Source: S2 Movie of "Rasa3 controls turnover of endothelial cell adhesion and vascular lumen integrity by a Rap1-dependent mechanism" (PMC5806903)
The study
The authors remove or reduce Rasa3, which acts on the small GTPases Rap1 and R-Ras, in mice, zebrafish and cultured human umbilical vein endothelial cells (HUVECs), and examine blood vessels, cell adhesion and migration.

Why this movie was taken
To follow the contacts between migrating cells and the surface beneath them. HUVECs were co-transfected with siRNA and paxillin-GFP; paxillin is a component of cell-matrix adhesions, so bright spots and streaks on the black background are labelled adhesions. Live TIRF microscopy, 100x oil objective, at 37°C, shown in greyscale. Two panels side by side: left, control siRNA (siControl); right, siRNA against Rasa3 (siRasa3). One image every 2 min; the printed clock (h:min) runs from 00:00 to 07:08 h. Each distinct image is repeated over about three video frames. Scale bars 10 µm. The authors' measurements concentrated on adhesions maturing just below the lamella.

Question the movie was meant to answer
How do adhesions form, change and disappear over time in migrating cells, and does this differ between control and Rasa3-depleted cells?

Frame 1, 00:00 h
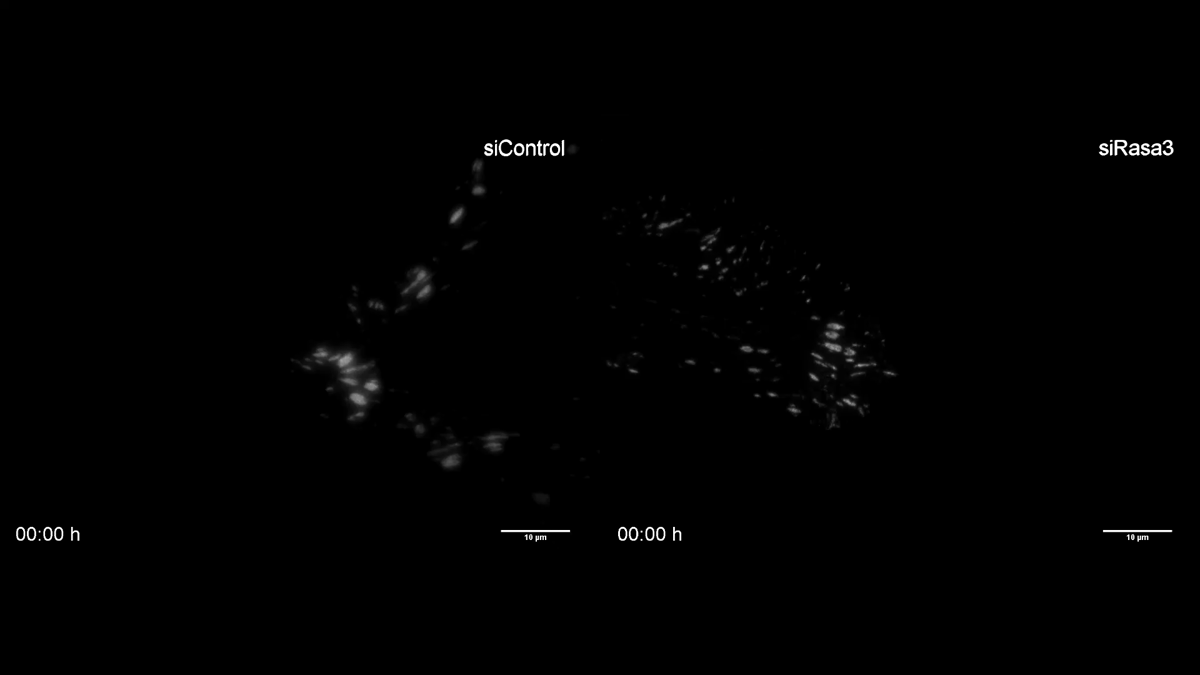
An endothelial cell grips its substrate through integrins, which talin and paxillin, among other proteins, couple to actin. In migrating cells generally, small contacts form near the advancing edge; many dissolve, while others grow under actomyosin tension into focal adhesions that must later disassemble for the cell to move on. Active Rap1 and R-Ras promote integrin activation, and Rasa3, a GAP, returns both to their inactive GDP-bound form. The experiment asks whether losing that brake changes how adhesions are built and dismantled.

Paxillin-GFP, seen by TIRF only close to the substrate, shows both cells already attached. The control cell concentrates paxillin in relatively few broad plaques and streaks, roughly 2–5 µm long, densest in one patch, with further groups probably following its margins around an adhesion-poor interior. Their size suggests mature, load-bearing adhesions. The Rasa3-depleted cell carries many more, mostly smaller and slimmer contacts, scattered along a broad band and clustered more brightly at one end.

This is one cell per condition, and paxillin-GFP level or slight defocus in the control could exaggerate the size difference. A single frame cannot show direction of migration or turnover: small adhesions could be newly formed, shrinking or stably small.

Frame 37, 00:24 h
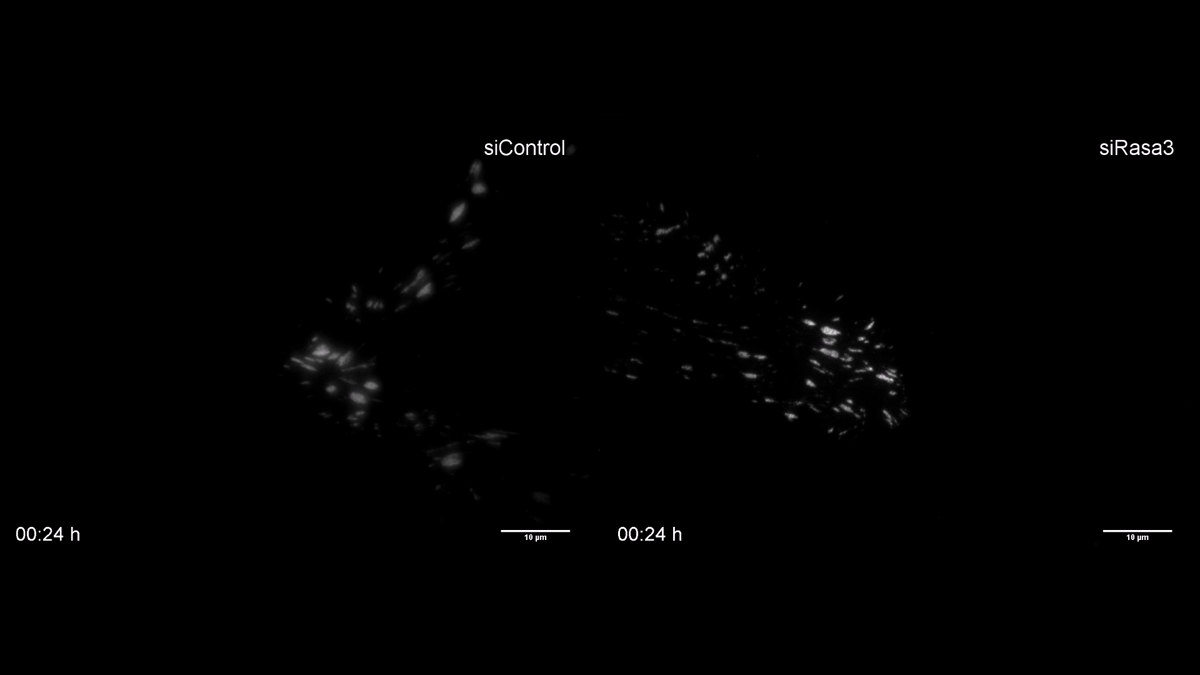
Both cells are remodelling their adhesions, and each appears to be protruding from its most densely adherent end. In the Rasa3-depleted cell, small paxillin contacts are added at the rim of the bright cluster, whose edge advances roughly 2 µm, while several contacts already in that cluster brighten, consistent with maturation. Over the same 24 min many fine contacts along one flank disappear, especially between the cluster and the more distant groups, so disassembly is clearly still possible without normal Rasa3 levels. Thin, aligned streaks persist or strengthen behind the cluster, perhaps on contacts pulled along stress fibres.

The control cell also adds small contacts outside its main patch, where a few grow, and faint ones appear near the flanking groups. Its large plaques mostly hold position, but several inner ones fade, probably as paxillin leaves older adhesions, though bleaching may contribute. The early contrast is therefore a wider loss of small contacts in the depleted cell, not a general failure of turnover.

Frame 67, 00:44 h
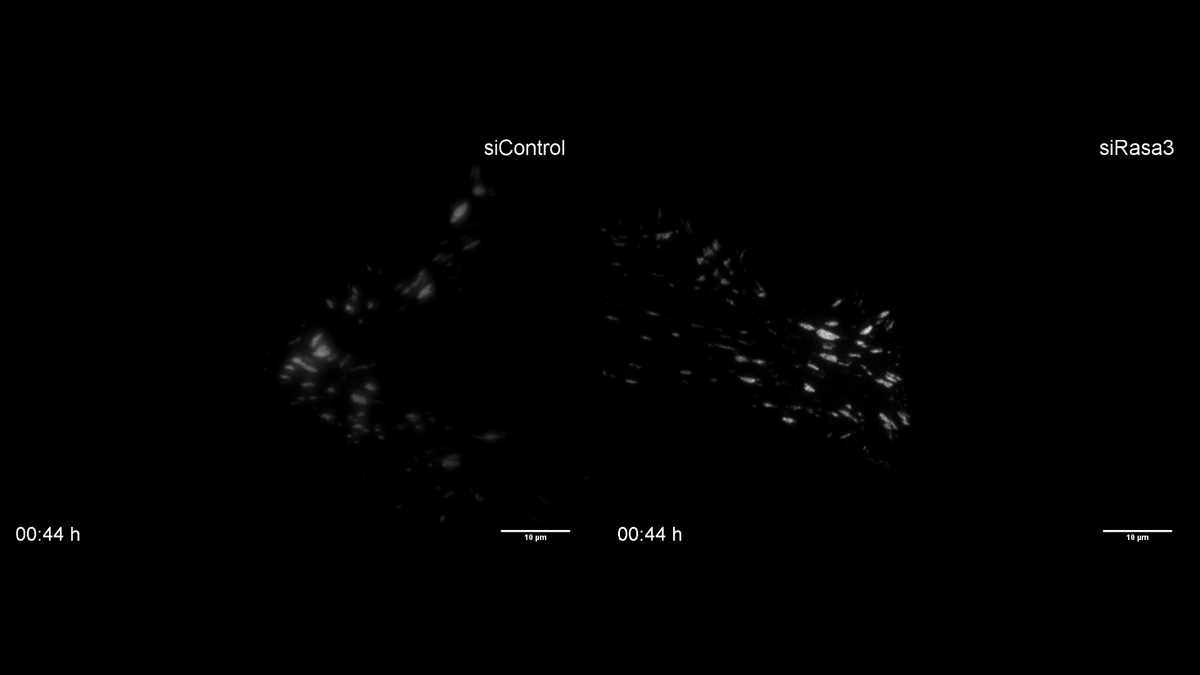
The control cell is now passing its grip outward. At the outer rim of its main patch, small paxillin contacts lengthen and brighten into streaks, and new faint ones appear just beyond them. Meanwhile the thin streaks and large plaques on the inner side fade and shrink steadily. Growth and fading side by side show that bleaching cannot explain all the loss, and fit front assembly with disassembly behind a slowly advancing edge. The process is selective: in one flanking group a row of spots dwindles while nearby contacts persist.

The Rasa3-depleted cell keeps its largest contacts in place through the same 20 min. Contacts near its front grow, probably under actomyosin tension, but the front itself advances little; fine contacts at one corner come and go. Aligned contacts behind remain or strengthen, and fine ones reappear along a flank, so the earlier net loss of small contacts was not sustained. Longer retention of mature adhesions would fit excess integrin activation, but this interval is too short to establish it.

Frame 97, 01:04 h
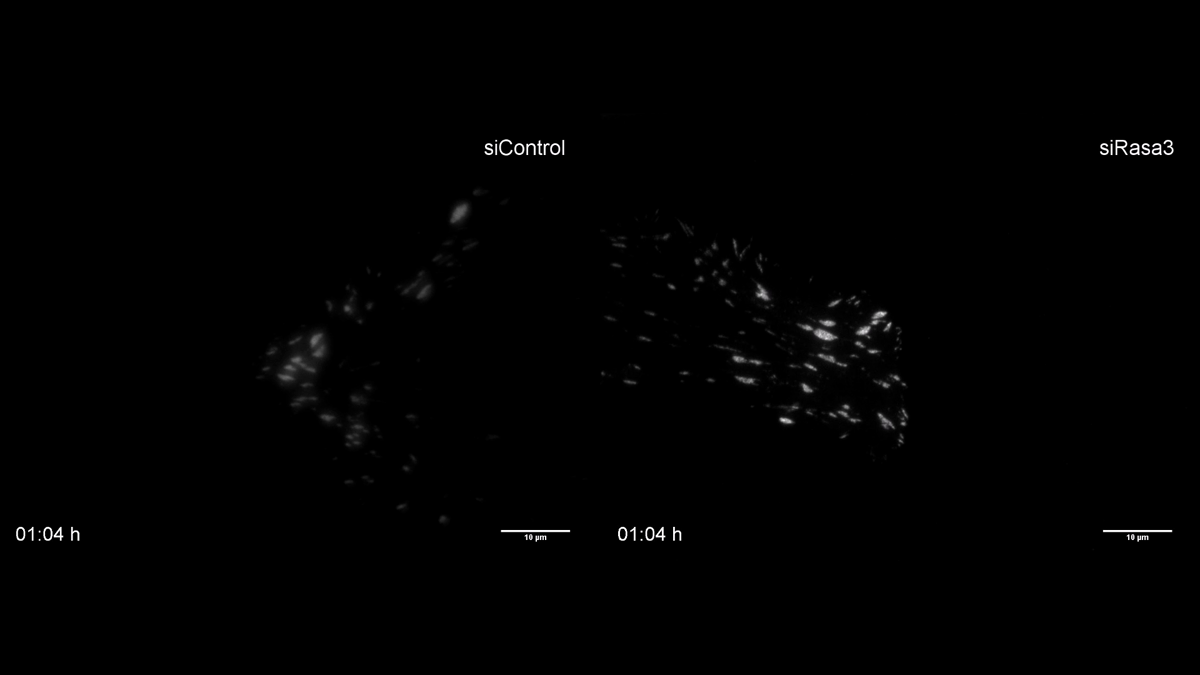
The control cell keeps moving its grip forward: paxillin contacts at the outer rim of its main patch grow and new ones form beyond them, carrying the adherent edge roughly 3 µm outward in 20 min. Behind it, inner contacts fade, and plaques in the trailing part of one flank shrink gradually to almost nothing, probably as integrin–actin links are dismantled there. One large plaque on the opposite flank persists, so disassembly remains selective.

The Rasa3-depleted cell builds without comparable advance. Tiny contacts appear along its nearly stationary front, while the largest plaques behind stay in place and bright. Along one side, slender contacts lengthen outward and one neighbour grows into a branched cluster, suggesting a second site of protrusion; older spots just inside it weaken, so turnover continues locally. Persistence of the big plaques now spans about 40 min, which fits prolonged integrin activation, but the control's surviving plaque shows that longevity alone is not specific to Rasa3 loss.

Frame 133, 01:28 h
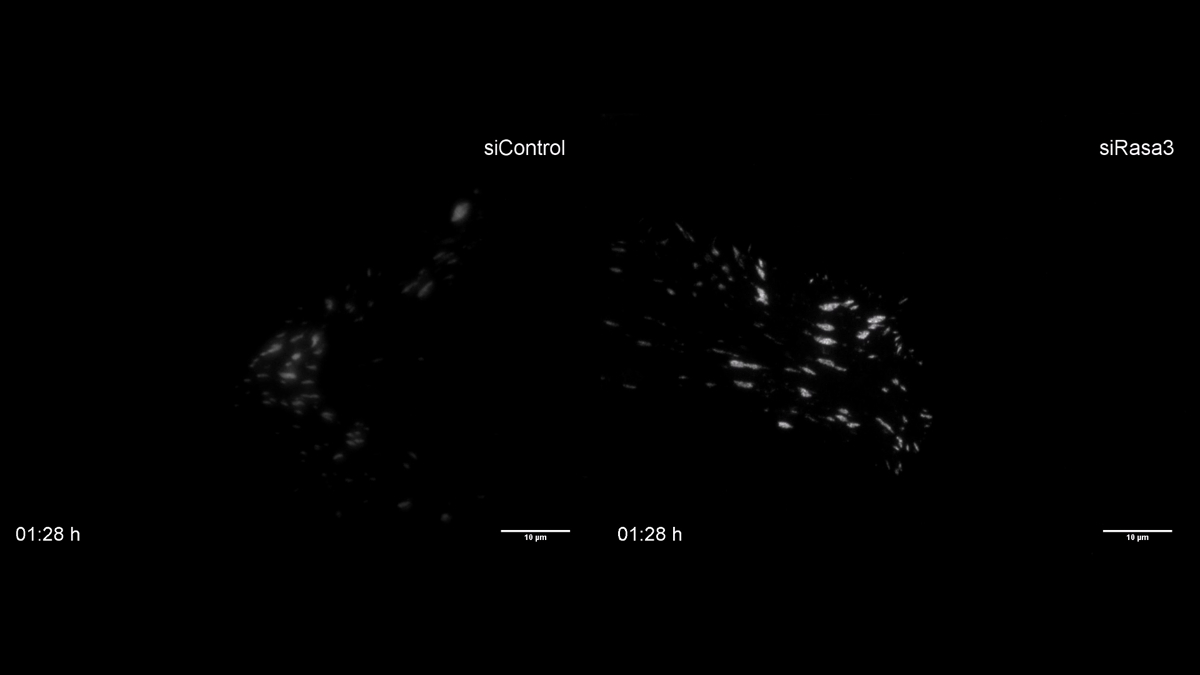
The Rasa3-depleted cell has resumed protruding, so its earlier stall was temporary. It plants faint paxillin contacts a few micrometres beyond the lower part of its old front and at the adjacent corner; over about 15–20 min several become distinct short streaks, and the rest of the front begins to follow. Nascent adhesions can therefore form and mature without normal Rasa3 levels. Old front contacts fade in places, and the largest plaque shrinks while a smaller neighbour grows. Most other big plaques, however, neither slide nor dissolve, so the cell extends while its established grip stays anchored, as slow integrin deactivation could produce.

The control cell adds small contacts about 2 µm ahead of its main patch and more faintly along its lower flank. Inside the patch, contacts redistribute rather than simply enlarge, while one neighbouring group dwindles to a few spots. Its large flank plaque still persists, so the cells now differ more in how widely older adhesions are retained than in assembly.

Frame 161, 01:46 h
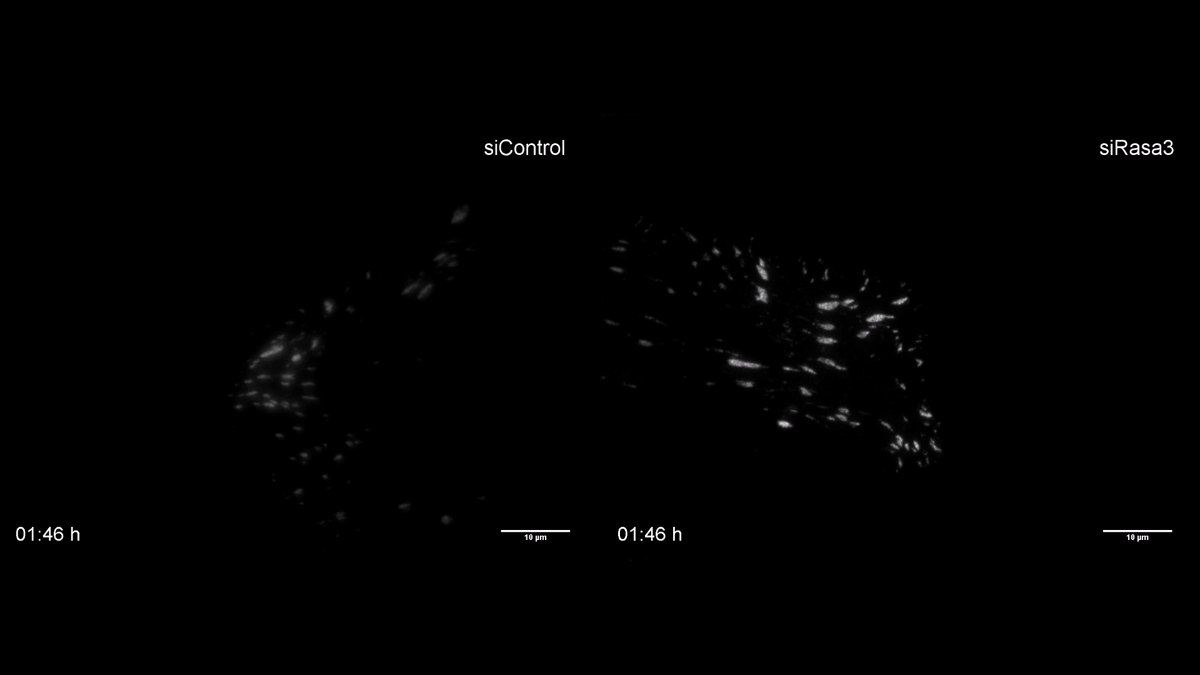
The control cell is now releasing its most durable grip: the large flank plaque that had outlasted its neighbours dims and narrows steadily over these 18 min. Bleaching may add to this, but small paxillin contacts along the opposite flank brighten and spread outward as an older group there breaks up, so adhesion is probably being redistributed. In the main patch, broad inner plaques fade while the outer contacts form a tighter array, with only about 1–2 µm of advance.

The Rasa3-depleted cell strengthens its new footholds. Contacts crowd and brighten at its lower front corner, one thin streak at the upper corner thickens into a plaque, and short contacts appear along the upper margin pointing outward, suggesting protrusion and pulling there too. A long streak behind the lower corner shrinks and some mid-front contacts fade, so young adhesions still turn over. Most large plaques further back stay fixed, though a few shrink. This widens the contrast in retention, consistent with slowed integrin deactivation but still only one cell each.

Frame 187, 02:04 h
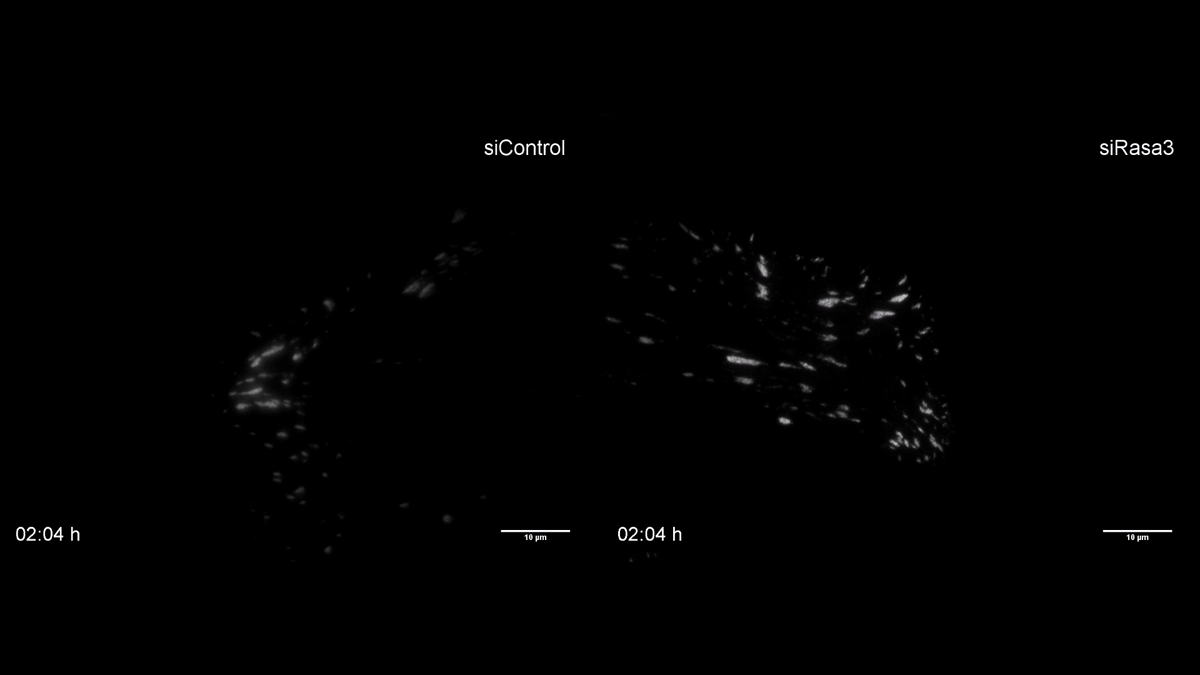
The Rasa3-depleted cell is extending its front while starting to dismantle part of the older grip behind it. Fine paxillin contacts appear beyond the middle of the front within the first 8–10 min, and some become short streaks. A fringe of tiny contacts then forms outside the lower corner by about 02:00 h, roughly 1 µm ahead of the earlier ones. At the upper corner, an established contact enlarges into a plaque, probably by recruiting more proteins under actomyosin tension. Meanwhile two medium plaques further inside shrink progressively, although the largest neighbours and the rear streak barely move. Retention is therefore selective: disassembly reaches mature adhesions too, which argues against a complete block.

The control cell reorganises its main patch into fewer, longer streaks near the outer edge as inner contacts fade, with only faint new spots beyond. Its most distant flank plaque dims, but the pair nearer the patch persists, so the flank release noted earlier is incomplete.

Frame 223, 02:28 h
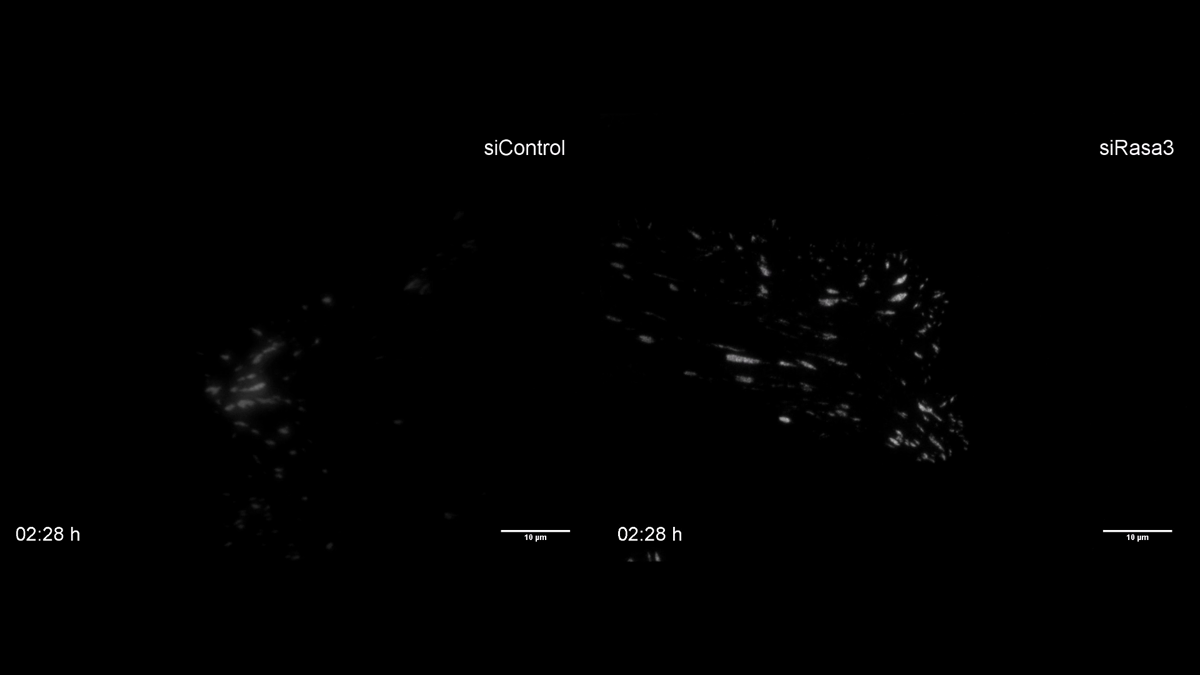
The Rasa3-depleted cell is widening its protrusion and replacing part of its grip just behind the front. From about 02:12 h it lays down tiny paxillin contacts beyond the upper corner and middle of the front, then along the upper margin, while the lower corner advances roughly 2–3 µm. One large plaque behind the upper corner thins steadily to a faint streak, yet its outer neighbour stays large and another contact just beyond enlarges. That points to local dismantling, perhaps as tension shifts to the newer contacts. The long streak further back barely moves, so retention remains selective.

The control cell pushes a small tip about 2–3 µm ahead of its main patch, where a contact visible by about 02:12 h brightens into a distinct adhesion. The pair of flank plaques that had persisted loses about half its paxillin signal, and the most distant plaque is almost gone, so release is spreading along that flank. Late blurring and haze suggest some defocus, which may exaggerate the loss in the pair.

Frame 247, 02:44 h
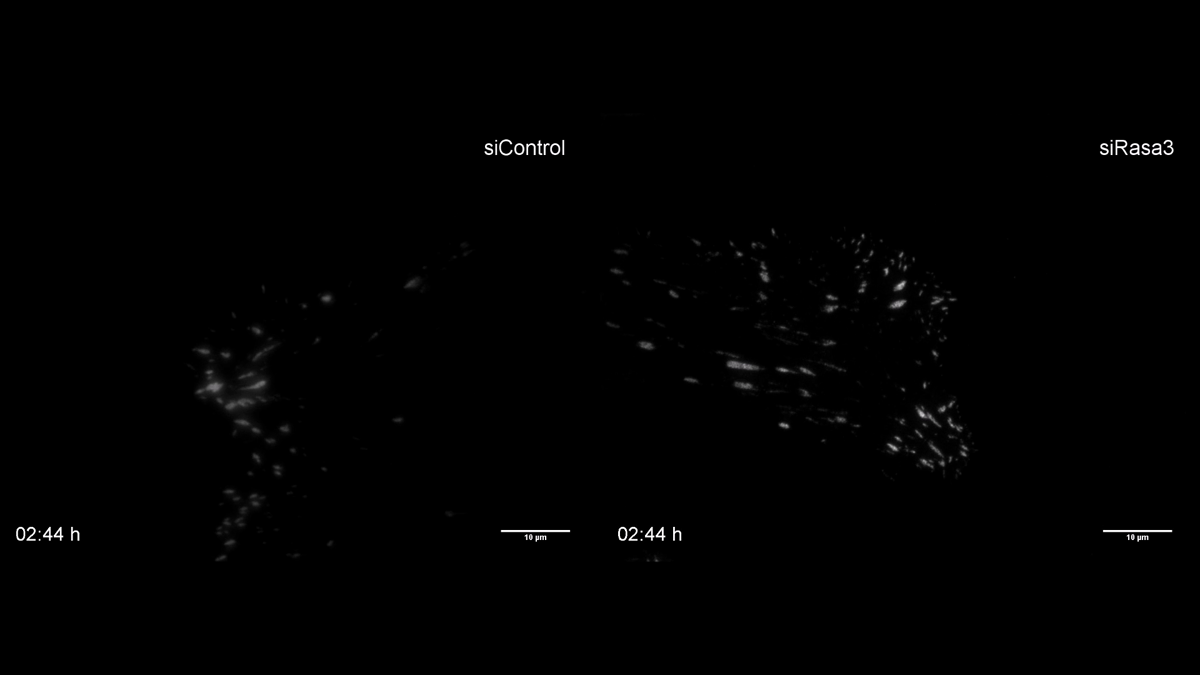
The control cell is consolidating its new tip. The contact there enlarges and brightens by about 02:36 h, probably as tension recruits more paxillin, and new contacts form around it, the outermost roughly 2 µm ahead. Behind it, the upper inner streak thins while neighbouring streaks persist. Along the lower flank, small contacts strengthen and multiply, although returning focus sharpens them too. The most distant flank plaque disappears by about 02:40 h even as focus improves, so its release is real; of the pair nearer the patch, one member shrinks while the other stays attached.

The Rasa3-depleted cell spreads at both corners. Along the upper margin, short paxillin contacts form and lengthen pointing outward, reaching about 2–3 µm further, and the lower corner fans into a broader array of streaks. Between them the front gains little. The big plaque behind the upper corner, a different one from its stable outer pair, loses about 40% of its signal, while a plaque on the lower side dims only slightly and the long rear streak keeps its grip. Assembly remains vigorous, and the slower dismantling remains patchy.

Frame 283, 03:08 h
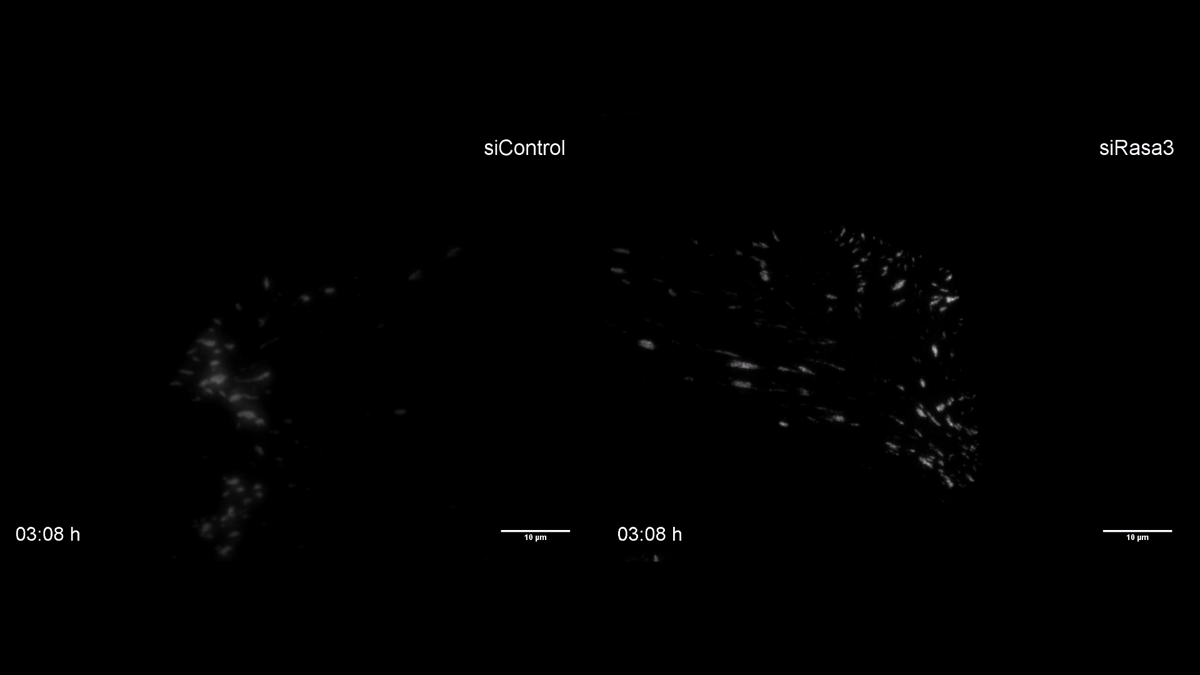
The Rasa3-depleted cell is closing the gap between its two protruding corners. Along the stalled middle of the front, sparse paxillin contacts grow brighter from about 02:52 h, notably one between the corners, while fresh spots join them and the lower corner fans toward this stretch. Contacts also form at that corner's lowest tip by 02:48 h and mature within 20 min. Behind the upper corner, one of the pair of plaques that had stayed stable loses about two-thirds of its signal while its partner barely changes, so turnover follows new assembly here too, but one adhesion at a time. The long central streak dims only modestly, and the most distant rear plaque holds without dimming.

The control cell plants faint contacts roughly 2–3 µm outside its main patch from about 02:56 h, which strengthen by 03:08 h. It dismantles the scattered contacts linking that patch to the lower flank group, leaving a nearly bare stretch between two compact zones; an inner streak fades too. Growing haze suggests defocus, but the selective loss points to real disassembly.

